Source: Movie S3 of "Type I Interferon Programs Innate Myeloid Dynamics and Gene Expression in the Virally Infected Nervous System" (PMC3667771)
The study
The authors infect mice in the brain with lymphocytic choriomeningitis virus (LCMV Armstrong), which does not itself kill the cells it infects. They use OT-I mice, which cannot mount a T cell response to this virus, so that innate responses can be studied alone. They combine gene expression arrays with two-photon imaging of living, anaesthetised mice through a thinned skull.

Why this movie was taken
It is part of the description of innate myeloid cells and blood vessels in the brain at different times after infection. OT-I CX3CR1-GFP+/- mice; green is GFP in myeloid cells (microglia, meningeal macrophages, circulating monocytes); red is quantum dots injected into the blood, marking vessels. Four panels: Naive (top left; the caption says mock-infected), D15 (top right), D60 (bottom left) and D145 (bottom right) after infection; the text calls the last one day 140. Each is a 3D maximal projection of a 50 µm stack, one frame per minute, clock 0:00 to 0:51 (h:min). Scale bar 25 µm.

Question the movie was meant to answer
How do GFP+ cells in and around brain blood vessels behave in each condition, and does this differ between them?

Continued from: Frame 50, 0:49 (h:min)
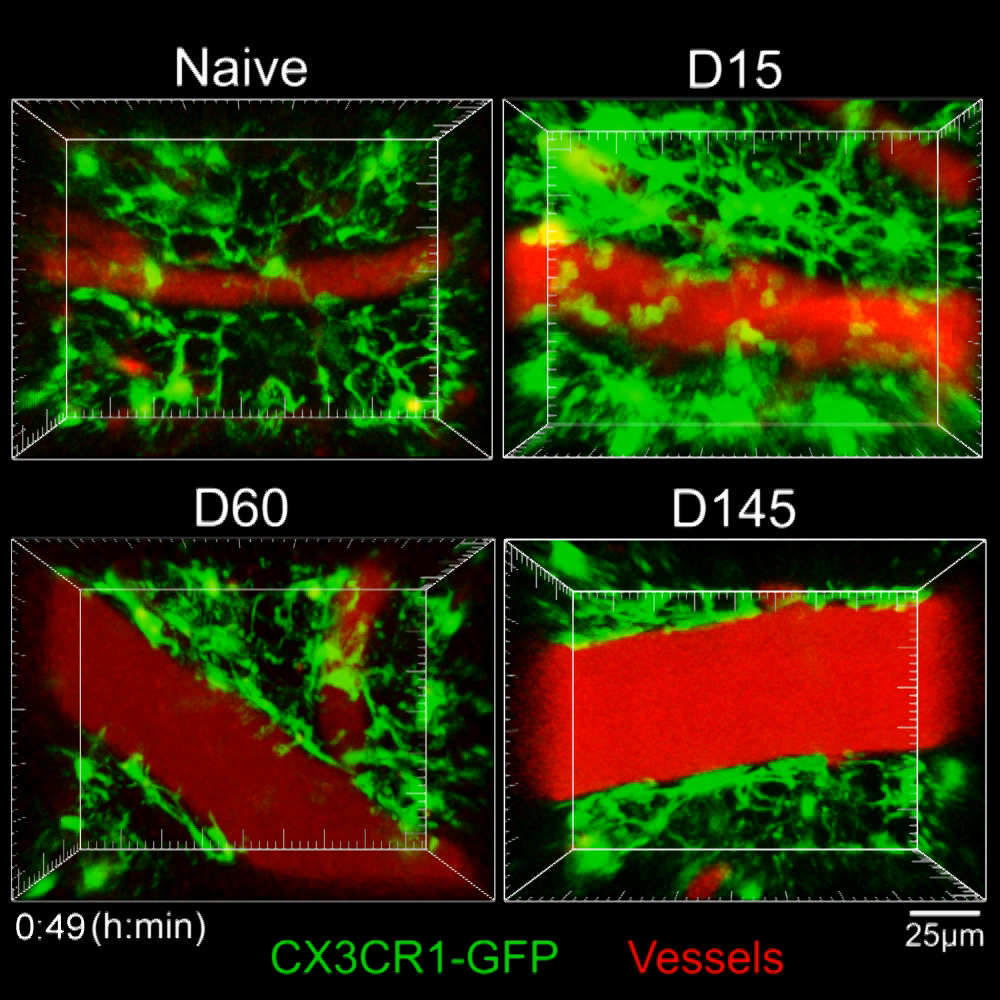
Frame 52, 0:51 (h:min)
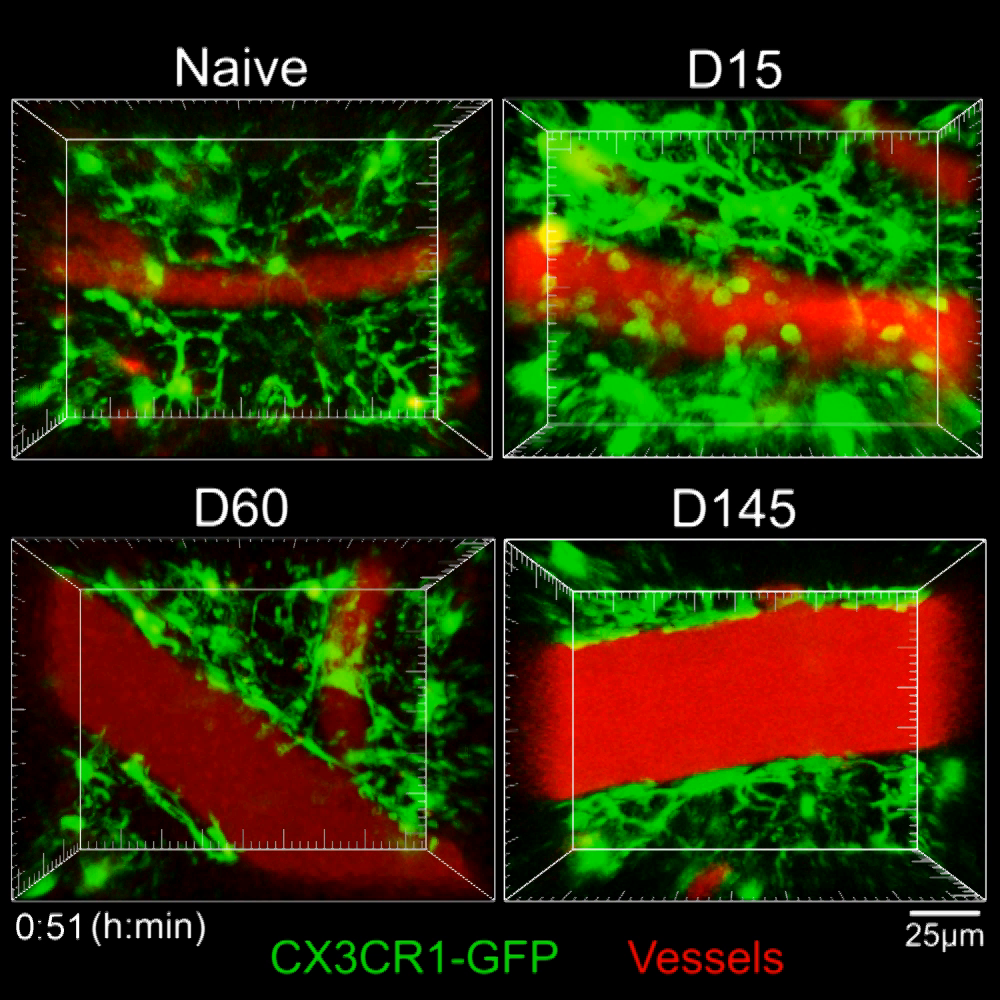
At D15, some monocyte groups are breaking up, which supports my reading of them as brief encounters. In the cluster near the lower wall, one cell separates by 0:50 and crawls along the vessel at about 7–8 µm per minute, while its partner barely moves. Another chain of touching cells also loosens, although a new pair sits together mid-vessel at 0:51. Most cells now look rounder, perhaps because they spread less between steps, but one frame cannot establish that.

The naive crawler that seemed to cross the vessel now moves along the far wall, back the way it came, at about 7 µm per minute. Such hairpin turns are known for patrolling monocytes in skin and mesenteric vessels (PMC5742122). Naive wall cells stay anchored, and D60 and D145 wall cells keep their places beside nearly bare lumens.

Crawling was seen in every condition, at broadly similar speeds apart from some slower D60 cells, so D15 differs mainly in how many monocytes are on the endothelium. That vessel probably displays more adhesion ligands, supporting patrol without an antiviral T cell response. No monocyte clearly left the blood for tissue. Macrophage-like cells border the vessels at D60 and D145, but single fields, differing calibres and focal drift limit that comparison.

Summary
Brain vessels carry two kinds of CX3CR1-GFP+ cell: resident microglia and macrophages that hold their places, and compact cells, probably monocytes, that grip the endothelium and crawl. Crawlers appear in all four conditions and are by far the most numerous at D15. There, compact cells crawl at about 5–10 µm per minute, cross the lumen (by 0:14), pass down and up a side branch (0:02–0:11, 0:21–0:26, 0:40–0:45) and move in opposite directions along one vessel (0:36–0:40), so they probably steer by integrin adhesion rather than drift with blood. Their number on one half falls and recovers (0:14–0:35), and from 0:21 the other half changes the opposite way, which suggests cells shuttling along the vessel. They gather in touching groups from 0:43 and partly separate by 0:51. In naive brain two wall cells stay anchored while single monocytes patrol: one covers about 85 µm (0:12–0:28), one leaves the field (0:36–0:41) and one seems to cross the vessel and turn back (0:41–0:51). At D60 and D145, elongated cells persist along both walls while a few compact cells crawl over the lumen (D60 0:03–0:45; D145 mainly 0:00–0:22). The branched D145 cells fade from 0:09 to about 0:18, probably through focal drift.

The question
The movie answers this partly. GFP+ cells differ between conditions more in how many crawl than in whether they crawl. Naive vessels carry one crawler at a time at about 5 µm per minute beside anchored wall cells; D15 carries roughly 15–20 compact cells at once, most of them moving and regrouping. D145 crawlers move at 7–8 µm per minute and D60 crawlers at about 2–7, a few at a time, beside stationary macrophage-like cells. Crawling in naive brain fits other work in resting brain venules (PMC7062284). The near absence of crawling late in the D60 and D145 recordings is insecure: at D145 the cells over the lumen fade along with small vessels while a deeper vessel comes into view, so the vessel surface probably left the imaged volume, and the D60 signal declines too. Each condition is one field, vessel calibres differ, and projection cannot separate luminal from perivascular cells. No extravasation was clearly seen.

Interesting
Crawling speed is similar in naive, D15 and D145 vessels, yet D15 carries many more crawlers. Infection may raise capture or dwell time without changing the motor programme. Confidence is moderate, as few cells were tracked outside D15. Counting arrivals, departures and dwell times in matched venules, with LFA-1 or VLA-4 blocked, would test it; VLA-4 binding to VCAM-1 recruits such monocytes to brain vessels in a fungal infection (PMC7062284).

D15 monocytes shift from one half of the vessel to the other and back, and touch in groups for minutes (0:21–0:51). They may follow moving adhesive or chemokine cues, or meet by chance. Confidence is low to moderate, as projection can fake contact and hide cells. Faster 3D tracking with measured blood flow, compared with randomised tracks, while labelling ICAM-1 and VCAM-1, would distinguish these.

At D60, GFP+ cells stay concentrated around a small side vessel throughout, while cells over the large lumen come and go. They may be perivascular macrophages maintaining a niche there, or cells lodged inside. The persistence is clear; identity and position are guesses. CD206 and basement-membrane staining, plus fate mapping of blood-derived cells, would test this.

